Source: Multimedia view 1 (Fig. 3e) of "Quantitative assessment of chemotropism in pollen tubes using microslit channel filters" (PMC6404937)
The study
The authors build a microfluidic device to quantify pollen tube attraction to an ovary in wild-type Torenia fournieri. A hand-pollinated style, cut to 15 mm, is inserted in the inlet; pollen tubes (about 8 µm in diameter) grow out of its cut end into PDMS channels filled with growth medium in 1% ultra-low melting point agarose, kept at 28 °C.

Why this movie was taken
It shows one part of the device, a shallow channel segment (13 µm high; the main channels are 90 µm high) placed before the assay area and intended to limit how many tubes enter it. The shallow segment is presumably the outlined rectangle at the centre, between deeper channels to the left and right. Greyscale images, no fluorescent marker mentioned. The printed clock is time after pollination (h:m), from 05:35 to 24:00, about 5 min per frame. Scale bar 100 µm. Whether an ovary was present in this device is not stated.

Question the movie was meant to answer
How do pollen tubes behave at the shallow segment, and does their passage through it change over time?

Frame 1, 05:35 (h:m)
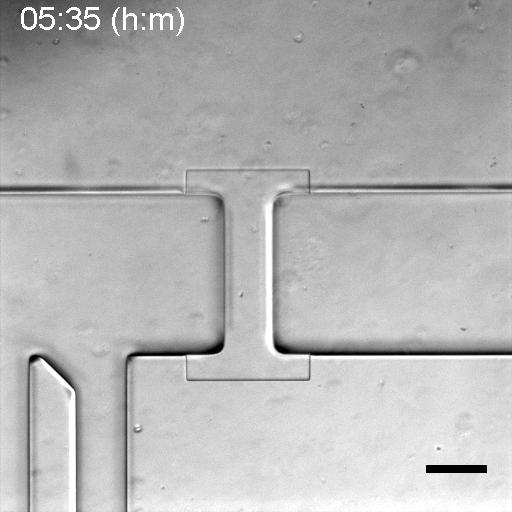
The cells under study, pollen tubes, have not reached this junction yet. The deep channels on both sides hold only agarose medium and specks, with no tube-like outline in the full view or the close-up. At 05:35 after pollination the tubes are probably still in the style or in channels outside this view.

Each pollen tube is a single cell that carries the sperm cells toward an ovule. It elongates only at its tip, where turgor drives expansion and vesicles deliver new membrane and pectin-rich wall, guided by a tip calcium gradient and actin. In other Torenia work, growth through the style makes tubes competent to respond to LURE peptides from the synergid cells. An ovary may not be present here, so attraction cannot be assumed.

The tubes will have to cross the shallow segment, a gap of about 80 µm between the rounded ends of the two deep channels. Its 13 µm height admits an 8 µm tube, but two could not cross over each other without being squeezed. The segment is far wider than a tube, so several could still pass side by side. The test is whether tips enter, turn aside or stall, and whether earlier tubes obstruct later ones. The empty segment gives a clean baseline, but does not yet show which side they will arrive from.

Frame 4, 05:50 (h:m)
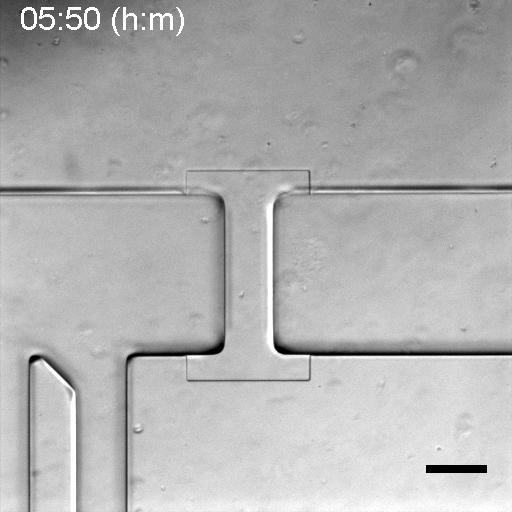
No pollen tube has reached the junction by 05:50. Both deep channels and the shallow segment remain free of tube outlines, and the specks in the agarose hold their positions. The medium is therefore not visibly drifting past the gap, so when tubes do appear, their advance can be read as tip growth and not as cells carried by flow.

The wait fits the distance the tubes must cover. To have left the 15 mm style by now, a tube would have needed to average about 2.6 mm/h since pollination, including the time for its grain to hydrate and germinate, and it would then still have to grow along the channel. The leading tubes are probably still upstream, though these frames cannot tell whether they are in the style or already in the agarose. The empty segment says nothing yet about whether it restricts entry.

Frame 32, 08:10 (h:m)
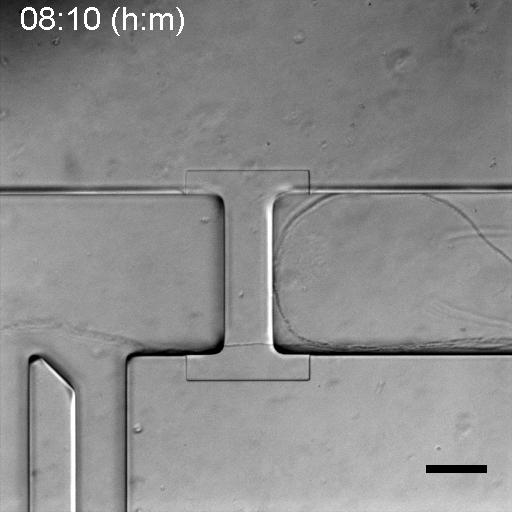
Pollen tubes have arrived from the right-hand channel, and the shallow segment is already sorting them. None was visible at 07:00. By 07:25 one ran along the lower wall and another had crossed to the upper wall and was bending at the channel's closed end.

The two paths then differ. By 07:45 a single tube had crossed the segment close to its lower edge and continued past the side-channel mouth. That is about 400 µm in 20 minutes, at least 1.2 mm/h, so the low ceiling does not visibly hold it up. The other tube follows the end wall downward and by 08:10 probably turns back along the lower wall, where several tubes now bundle.

Tip height probably decides the outcome: a tip level with the 13 µm slit slides in, while one higher or lower in the 90 µm channel meets solid wall, bends and keeps elongating along it. This would be mechanical guidance, needing no ovary signal. More tubes are entering behind, out of focus and so at other depths.

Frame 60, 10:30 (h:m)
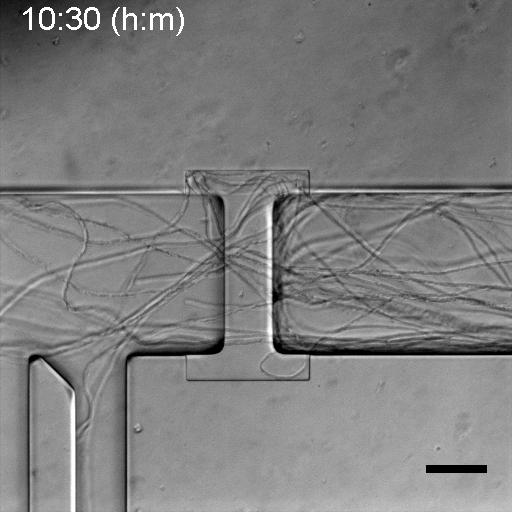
The pollen tubes now arrive as a crowd, and the shallow segment admits many of them without closing. By 08:35 a second route has opened: a tube follows the upper edge of the segment and emerges on the far side, and by 08:50 it is in the side channel. Tips leaving by this route advance about 90-120 µm per five minutes up to 09:10, or 1.1-1.4 mm/h, so the crossing leaves them as fast as the pioneer. By 10:30 roughly a dozen or more have crossed. Still more accumulate at the end wall, bending along it. Since arrivals also rose, more crossings need not mean easier passage.

Tubes cross over one another at the segment's exit and apparently inside it, so my note that 13 µm would hinder crossing needs softening. In other work Torenia tubes squeeze through gaps only 1 µm wide [PMC5431147]; here, older tubes are probably squeezed as well.

Contact with walls steers growth: tubes bunch in the upper corners, and one enters the lower pocket by 09:30 and has closed a loop by 09:40, changing little afterward, so it may have stalled. Shanks are not fixed once laid down: the free part of the second-route tube swings toward the side channel between 08:40 and 08:45, so the agarose is soft enough for tubes to be displaced. Beyond the segment tubes fan out, some into the side channel, showing no shared heading that would indicate attraction.

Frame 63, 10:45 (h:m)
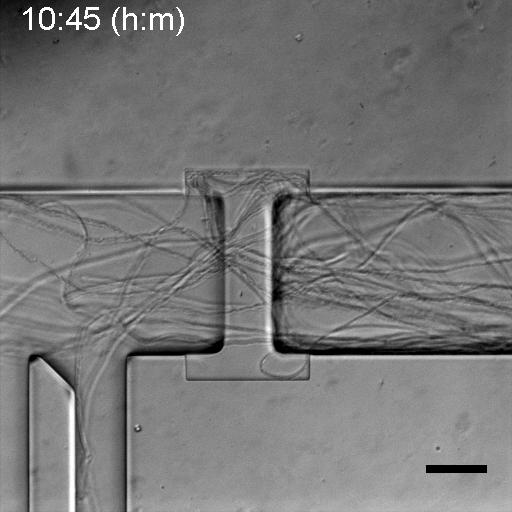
Pollen tubes keep crossing the shallow segment, and tips leaving it are still elongating. One tip beyond the exit advances about 45 µm between 10:30 and 10:35 and a similar distance by 10:40, roughly 0.5 mm/h. That is less than half the early pioneer's rate of at least 1.2 mm/h. Squeezing is an unlikely cause: earlier tips left this segment at 1.1-1.4 mm/h, and in other work Torenia tubes grew at about 22-23 µm per minute both before and after a 1 µm gap [PMC5431147]. Later tubes may be less vigorous, or contact with neighbours may cost them speed.

By 10:45 another blunt tip has emerged nearby, and the diagonal bundle toward the side channel has thickened. The tubes still converge near the middle of the exit, so earlier tubes impede newcomers too little to close the gap and may even guide some of them.

In the side channel, another tip follows the island's wall away from the junction, covering about 100 µm by 10:45, or 0.4 mm/h. The wavy shank behind it is drawn straighter along that wall, so older shanks are shifted within the soft agarose as well as extended at the tip. The loop in the lower pocket stays unchanged, strengthening the case that this tube has stalled.

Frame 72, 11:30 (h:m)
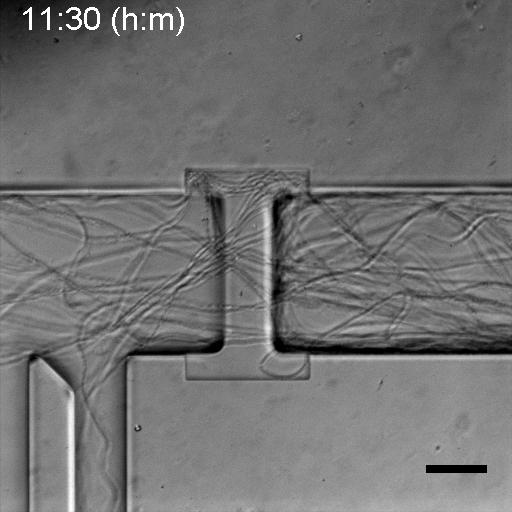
Pollen tubes that fail to enter the shallow segment are now growing back the way they came, while others still cross. In the approach channel, a blunt tip comes out of the crowd at the end wall at 10:45 and heads away from the segment. It advances at about 0.3 mm/h until 11:15, then covers another 70-80 µm by 11:25 on a wavy path, about 0.5 mm/h. It probably hit the end wall and turned, so its tip machinery still works and only its heading has changed. It has grown as slowly as tips beyond the exit without passing the gap, which again points away from squeezing; age or crowding fits better. A second tube end becomes visible in the lower half of this channel by 11:25, oriented across the channel.

Beyond the segment, one tip crosses the far channel at about 0.4 mm/h between 10:50 and 11:00, and by 11:05 a new tip has rounded the corner into the side channel and continues along it. Passage is therefore still being used. There the wavy tube, which lay along the island's wall, swings about 50 µm across the channel by 11:00, so the shank is displaced and not only extended. The loop in the lower pocket remains unchanged.

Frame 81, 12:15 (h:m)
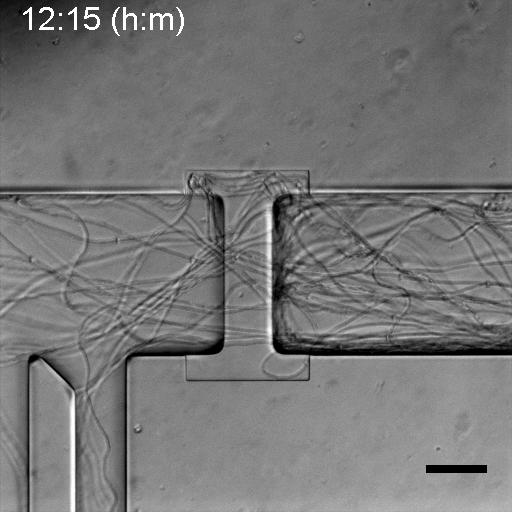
Pollen tubes are still crossing the shallow segment, and growth continues beyond it while upstream crowding persists. By 11:50 a new arched tube lies in the middle of the segment, and by about 12:00 it has emerged toward the lower wall of the far channel. By 12:05-12:10 another strand joins the upper part of the segment. These appear while focus is steady, so they are later crossers, and the tubes already present have not closed the gap.

Further tubes, out of focus and so at another depth, appear in the side channel beside the wavy one by about 11:55. Others become visible on the far side of the island bordering it. Tubes therefore use both outlets, again without a common heading. Most shanks keep their general courses, although the uppermost strand in the segment has slid sideways by roughly 20 µm since 10:30, perhaps pushed by neighbours.

In the approach channel, tubes still curve along the end wall, and a small tangle forms near the upper wall by 12:15, probably curling or stalled tubes. Small cross-marks have appeared on several shanks in places that were clear before the tubes arrived. They could be callose plugs, which in growing pollen tubes are thought to close off older regions and keep the cytoplasm near the tip [PMC3502330], but without callose staining this is a guess.

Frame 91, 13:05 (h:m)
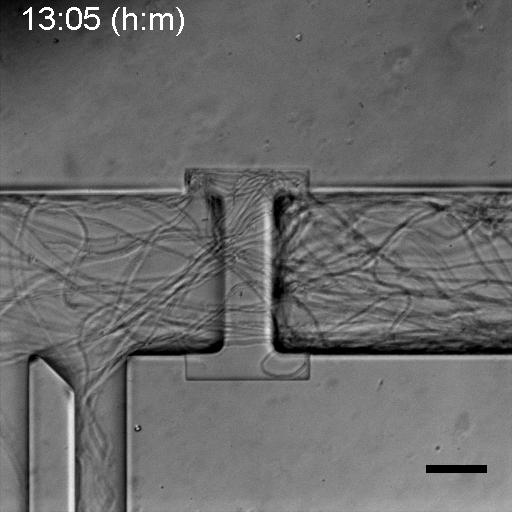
The pollen tubes continue to tangle upstream of the shallow segment, while beyond it at least one tube turns back. From 12:25 a tip grows out of the side channel past the end of the island and on into the far channel, about 190 µm by 12:50, or 0.45 mm/h. A tube that had crossed and entered the side channel has probably reversed there, so the side channel does not hold tips by attraction. A second tip in the far channel lengthens between 12:40 and 12:55 at about 0.4 mm/h.

Upstream, the knot by the approach channel's upper wall enlarges from 12:15 to 12:55, before focus changes. This fits tips still adding wall while curling among their neighbours, because stalled tubes alone would not enlarge it. My earlier alternative that these tubes had stalled is therefore weaker.

Within the segment, new strands appear near the lower edge by about 12:35, again before the focus shift at 13:05, so entry continues. More strands fan through the upper part, and the tubes share the gap without visibly sealing it. The pocket loop keeps its course; its doubled outline at 13:05 is probably defocus.

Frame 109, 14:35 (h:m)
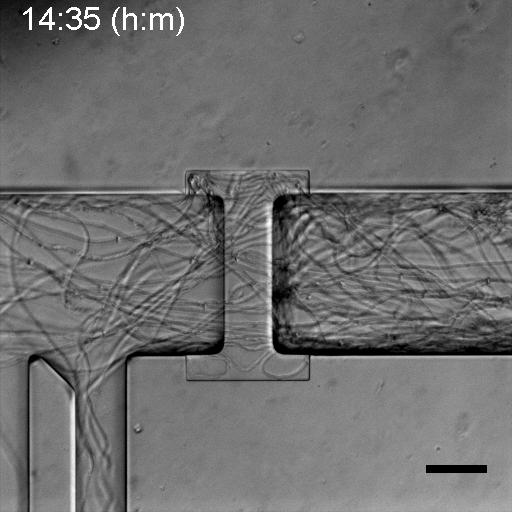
Pollen tubes are still entering and elongating within the shallow segment, eight and a half hours into the recording. At 14:05 a tip enters the lower pocket from the approach side, beside the old loop. In the next five minutes it adds roughly 80 µm, about 1 mm/h, close to the early pioneer. By 14:15 it has reached the exit-side corner and turned, and by 14:25 it has closed a second loop there, while its shank rises into a V between the loops. The dip and the new loop are therefore one tube. The pocket's corner turns it back, as it did the first tube: passage is open, but some entrants are trapped by its geometry.

This late tip shows that neither the hours since pollination nor the low ceiling forces slow growth. It had open space ahead of it, which makes crowding a better explanation for the slower tips, although it may also be a tube that started late.

A coil in the upper exit-side corner also thickens, with more strands curving from it into the far channel, so corners both retain and redirect tubes.

Upstream, a U-shaped course appears near the end wall by 14:05 and then holds. Growth of a turned-back tube or a shank pushed aside by neighbours could produce it. Most other shanks keep their courses, and the old loop remains unchanged.

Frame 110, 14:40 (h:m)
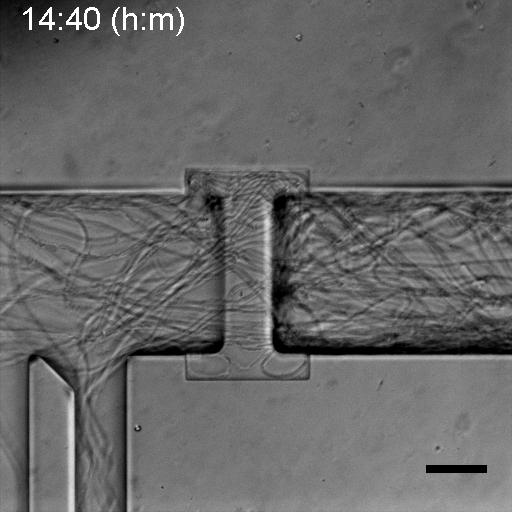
The pollen tubes show no clear new growth in these five minutes. A focus shift exposes a different layer of tubes in the deep channels, so the changed pattern upstream, including an oblique strand in its lower half, is not evidence of new arrivals. It does show that the crowd is stacked in depth. In the shallow segment the fan and the lower parallel strands stay recognisable, as expected for tubes confined to a thin layer.

The lower pocket is the better test, because its few outlines remain traceable. The newer loop, the stretch dipping between the loops and the old loop all keep their courses. A tip growing at the earlier 0.5 mm/h would have added about 40 µm, so none is visibly extending there at that rate. The newer tube may have slowed or stalled, or its tip may already have rejoined the crowd. The upstream U-shaped course also holds, giving no sign that neighbours are moving it.

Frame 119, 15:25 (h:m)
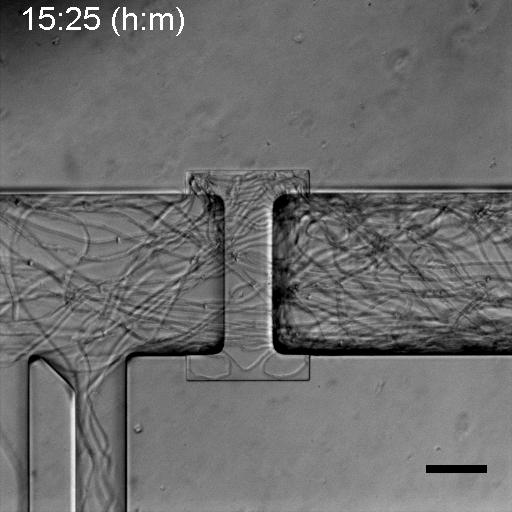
The pollen tubes are still growing on both sides of the shallow segment. Beyond it, one tip advances about 50 µm between 14:50 and 14:55, and another, near the far limit of the view, about 50 µm between 15:20 and 15:25, or 0.6 mm/h. By 15:25 a third leads out of the upper exit-side corner. Tubes that have crossed therefore remain active, though their passage through the segment was not seen.

Upstream, much of the growth goes into curls and turns. A rounded bend near the upper end wall becomes distinct by 14:55 and persists. Farther back, a small curl appears by 15:05 and changes shape through 15:25 within roughly 40 µm. In the lower half, a tube bends sharply toward the lower wall from about 14:55 and lengthens downward until 15:20, about 0.25 mm/h overall.

The small curl probably belongs to a tip turning repeatedly among neighbours: wall is still added, but growth direction is no longer sustained. Crowding could deflect it, while weakened tip polarity in an aging tube could look the same. Slight shifts in depth could mimic part of the change.

The pocket loops and the dip between them have held for 45 minutes, so the newer tube has probably stopped there or its tip has left.

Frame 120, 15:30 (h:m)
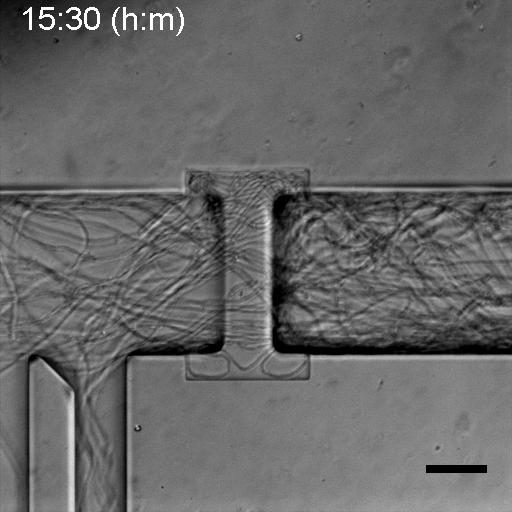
The pollen tubes beyond the shallow segment keep growing through a focus shift that hides most change elsewhere. Near the far limit of the view, a tip already followed for ten minutes gains roughly another 30 µm, about 0.4 mm/h, and the tube leaving the upper exit-side corner also reaches farther along its course. Elsewhere the pattern differs throughout both deep channels at once, which tip growth at this rate could not produce. The small upstream curl can no longer be followed, so whether its tip is still turning is unknown.

The newly focused layer is still informative: upstream, tubes are tightly interwoven at this depth too, whereas beyond the segment clear agarose remains between the bundles. Many tubes are therefore probably being held back, as expected if only tips near the slit's height can enter, although their own curling adds to the upstream density.

Within the thin segment, the upper fan and lower parallel strands persist. The pocket loops and the dip between them also keep their courses, still without sign of an active tip.

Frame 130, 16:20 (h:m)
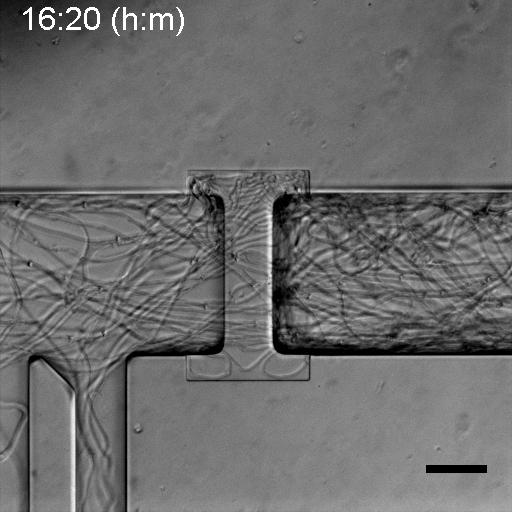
The pollen tubes are still growing nearly nine hours after the first reached the junction, and the clearest growth is beyond the shallow segment, where tips turn at whatever they meet. On the far side of the island bordering the side channel, a tip grows in by 15:40, meets the island's wall by about 15:55, bends back at 16:05 and forms a hairpin, advancing about 50 µm in the next five minutes, or 0.6 mm/h. In the far channel, a tube from the upper exit-side corner grows at about 0.5 mm/h between 15:40 and 15:45, then bends sharply where it reaches an older curved shank and follows that shank. Walls and other tubes therefore both steer tips after they have crossed.

These rates match those of several hours earlier, so tubes with room ahead of them show no general collapse of growth. Upstream, the tube bent toward the lower wall becomes clearer by 16:10 but follows the course it already had, so it has probably stopped.

The pocket loops stay unchanged for another 50 minutes. Strands still fan across the shallow segment, with no traceable new crossing.

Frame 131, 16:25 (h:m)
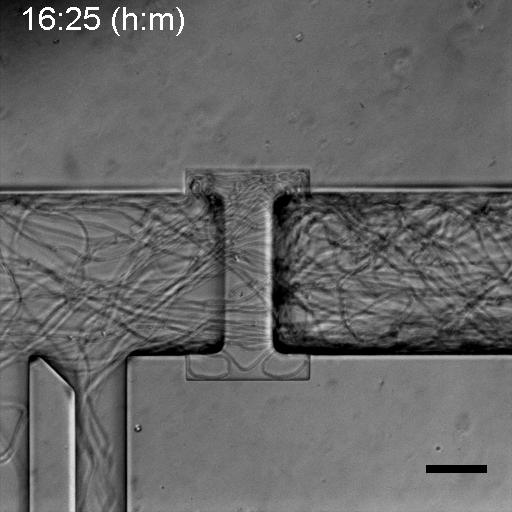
The pollen tubes show no growth separable from a focus shift in these five minutes, but the newly sharp layer shows how one tube was turned away. The tube in the approach channel that bends toward the lower wall now appears connected to an oblique stretch coming from the crowd. If the two are one tube, it was heading toward the segment, then bent down and slightly back while still about 110 µm short of the end wall. Contact with neighbours, or a spontaneous change in tip polarity, is therefore a likelier cause than the wall itself. Its lower end has hardly moved, consistent with stopped growth.

The hairpin beyond the island and the loops in the lower pocket also hold. Strands in the shallow segment keep their fan and parallel courses, and the coil in the upper exit-side corner is only better resolved, so no new crossing can be claimed.

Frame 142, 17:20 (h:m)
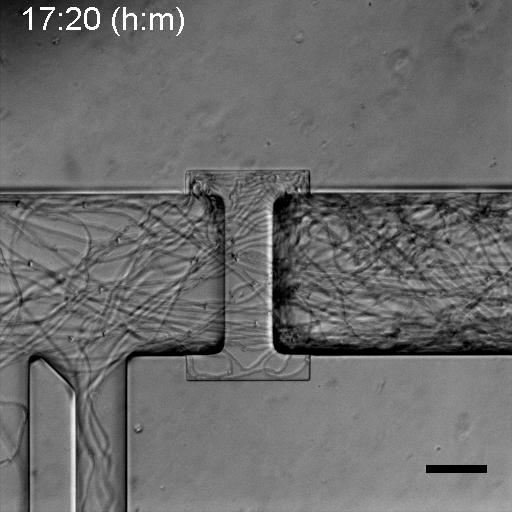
A late pollen tube has entered the lower pocket of the shallow segment, so passage has not ended. The pocket holds only its older loops and dip at 16:25. By 16:30 a new tube comes in from the approach side across the old loop, and by 16:35 it runs along the outer wall toward the exit-side corner. It gains at least 50 µm in those five minutes, 0.6 mm/h or more, so a late tip with open space ahead still grows briskly. Between 17:00 and 17:20 the strands in the pocket still shift slightly as it lies against the outer wall. The two older loops keep their main outlines, so arrest remains likely for them.

By 17:00 small paired marks have appeared across the newer loop's shank, which was clear before. They could be the start of a callose plug.

Upstream, the tangle in the channel's upper half gains rounded, tightly packed curls between 16:35 and 17:20, consistent with tips still adding wall without sustained direction. The down-turned tube there does not visibly lengthen, which supports its having stopped. Beyond the segment, the main bundles and side-channel strands largely hold.

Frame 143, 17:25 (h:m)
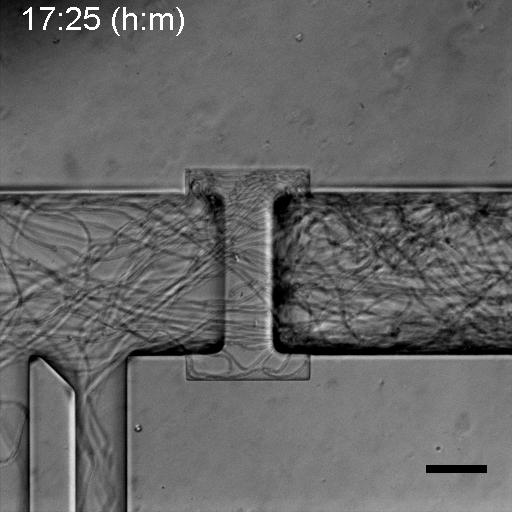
The pollen tubes show no growth separable from a focus shift over these five minutes: the pattern changes throughout both deep channels at once, including curved strands newly distinct in the lower half of the approach channel. The down-turned tube there keeps its course and its lower end stays put, in line with its having stopped.

In the lower pocket, the late tube along the outer wall and the older loops on either side survive the refocus, so its arrival was a lasting change. Whether its tip is still growing beyond the exit-side corner remains open, because a slow advance would be lost in the change of focus.

Beyond the exit, the newly sharp layer shows a diagonal bundle of several tubes running from the middle of the exit toward the side channel. Later tubes probably follow earlier ones along this route, but no tip is visible, so its clearer outline is not evidence of new crossings.

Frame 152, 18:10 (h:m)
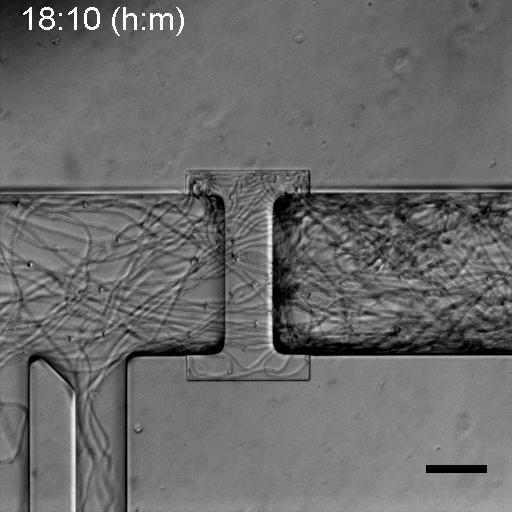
The pollen tubes upstream of the shallow segment go on adding wall to a local tangle, while tubes that have already crossed hold their courses. With focus nearly steady from 17:35, the knot in the upper half of the approach channel keeps rearranging, and a compact patch of short, strongly refracting bends develops at its lower margin by about 18:05. Tips coiling among neighbours would produce this; shanks buckling as others push past could contribute. The longer strands below the knot change much less, so the activity is local.

Beyond the segment, the main bundles, side-channel strands and hairpin show no clear extension, and no tip can be traced through the gap. The late tube in the lower pocket and its neighbouring loops also hold, so growth there has slowed or ended.

The sharper layer shows small dark marks on many shanks in the segment and far channel. They lie across tubes at sites that were mostly clear before the tubes arrived, and they stay put. Callose plugs walling off older parts of the tubes are therefore the likeliest explanation, though attached granules cannot be excluded without staining.

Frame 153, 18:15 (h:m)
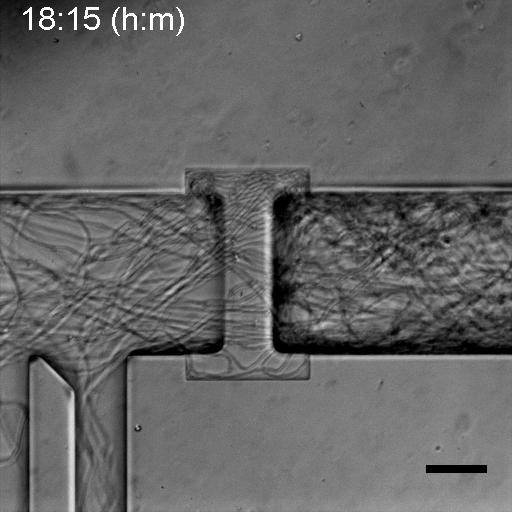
The pollen tubes show no growth separable from a focus shift over these five minutes, since both deep channels change pattern throughout at once.

The new layer does qualify my reading of the refracting patch in the approach-channel knot. At this depth it appears as a short set of nearly parallel strands running obliquely, with fainter strands continuing down toward the segment. Tubes slanting between layers, and not only coiling tips, could therefore account for part of it.

The small dark marks in the segment and far channel mostly fade, while many shanks stay visible. Small plugs across tubes would blur faster than long shanks, and tubes leaving the thin segment lie at similar depths, so this does not argue against callose plugs.

The diagonal bundle from the middle of the exit toward the side channel reappears along its earlier course, so this route is stable. The lower-pocket loops and the hairpin also hold, with no traceable new crossing.

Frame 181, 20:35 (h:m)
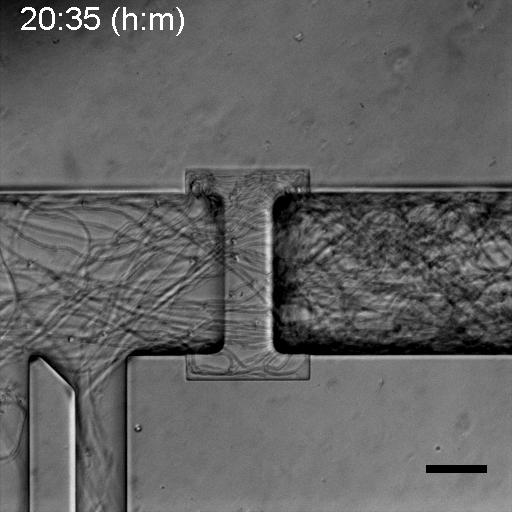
Pollen tubes are still entering the shallow segment, although most that have crossed hold their courses. In the lower pocket, a new strand appears beside the dip between 19:15 and 19:25 and extends to the exit-side corner. From about 20:10 the old loop, unchanged for ten hours, begins to lose its rounded outline and more strands gather along the outer wall. Another entrant, or pushing by neighbours, could explain this. Entry is therefore slow but not over, and the pocket shows it best because it is less crowded than the middle.

Beyond the island, a tip grows in above the hairpin at 18:35, bends into an S-shaped curl by 18:50 and then stops. Its smooth outline breaks up from about 19:10 and is granular by 19:35. The tube may have burst and released its cytoplasm, or degenerated; no moment of rupture was resolved.

Upstream, the knot's sharply refracting bends lose definition, and oblique strands converging on the middle of the end wall become clearer. Tips still adding wall, or shanks pushed by neighbours, would explain this. A speckled patch in the lower corner by the end wall persists from earlier, perhaps tight coils. The segment's fan and the main exit bundles also persist.

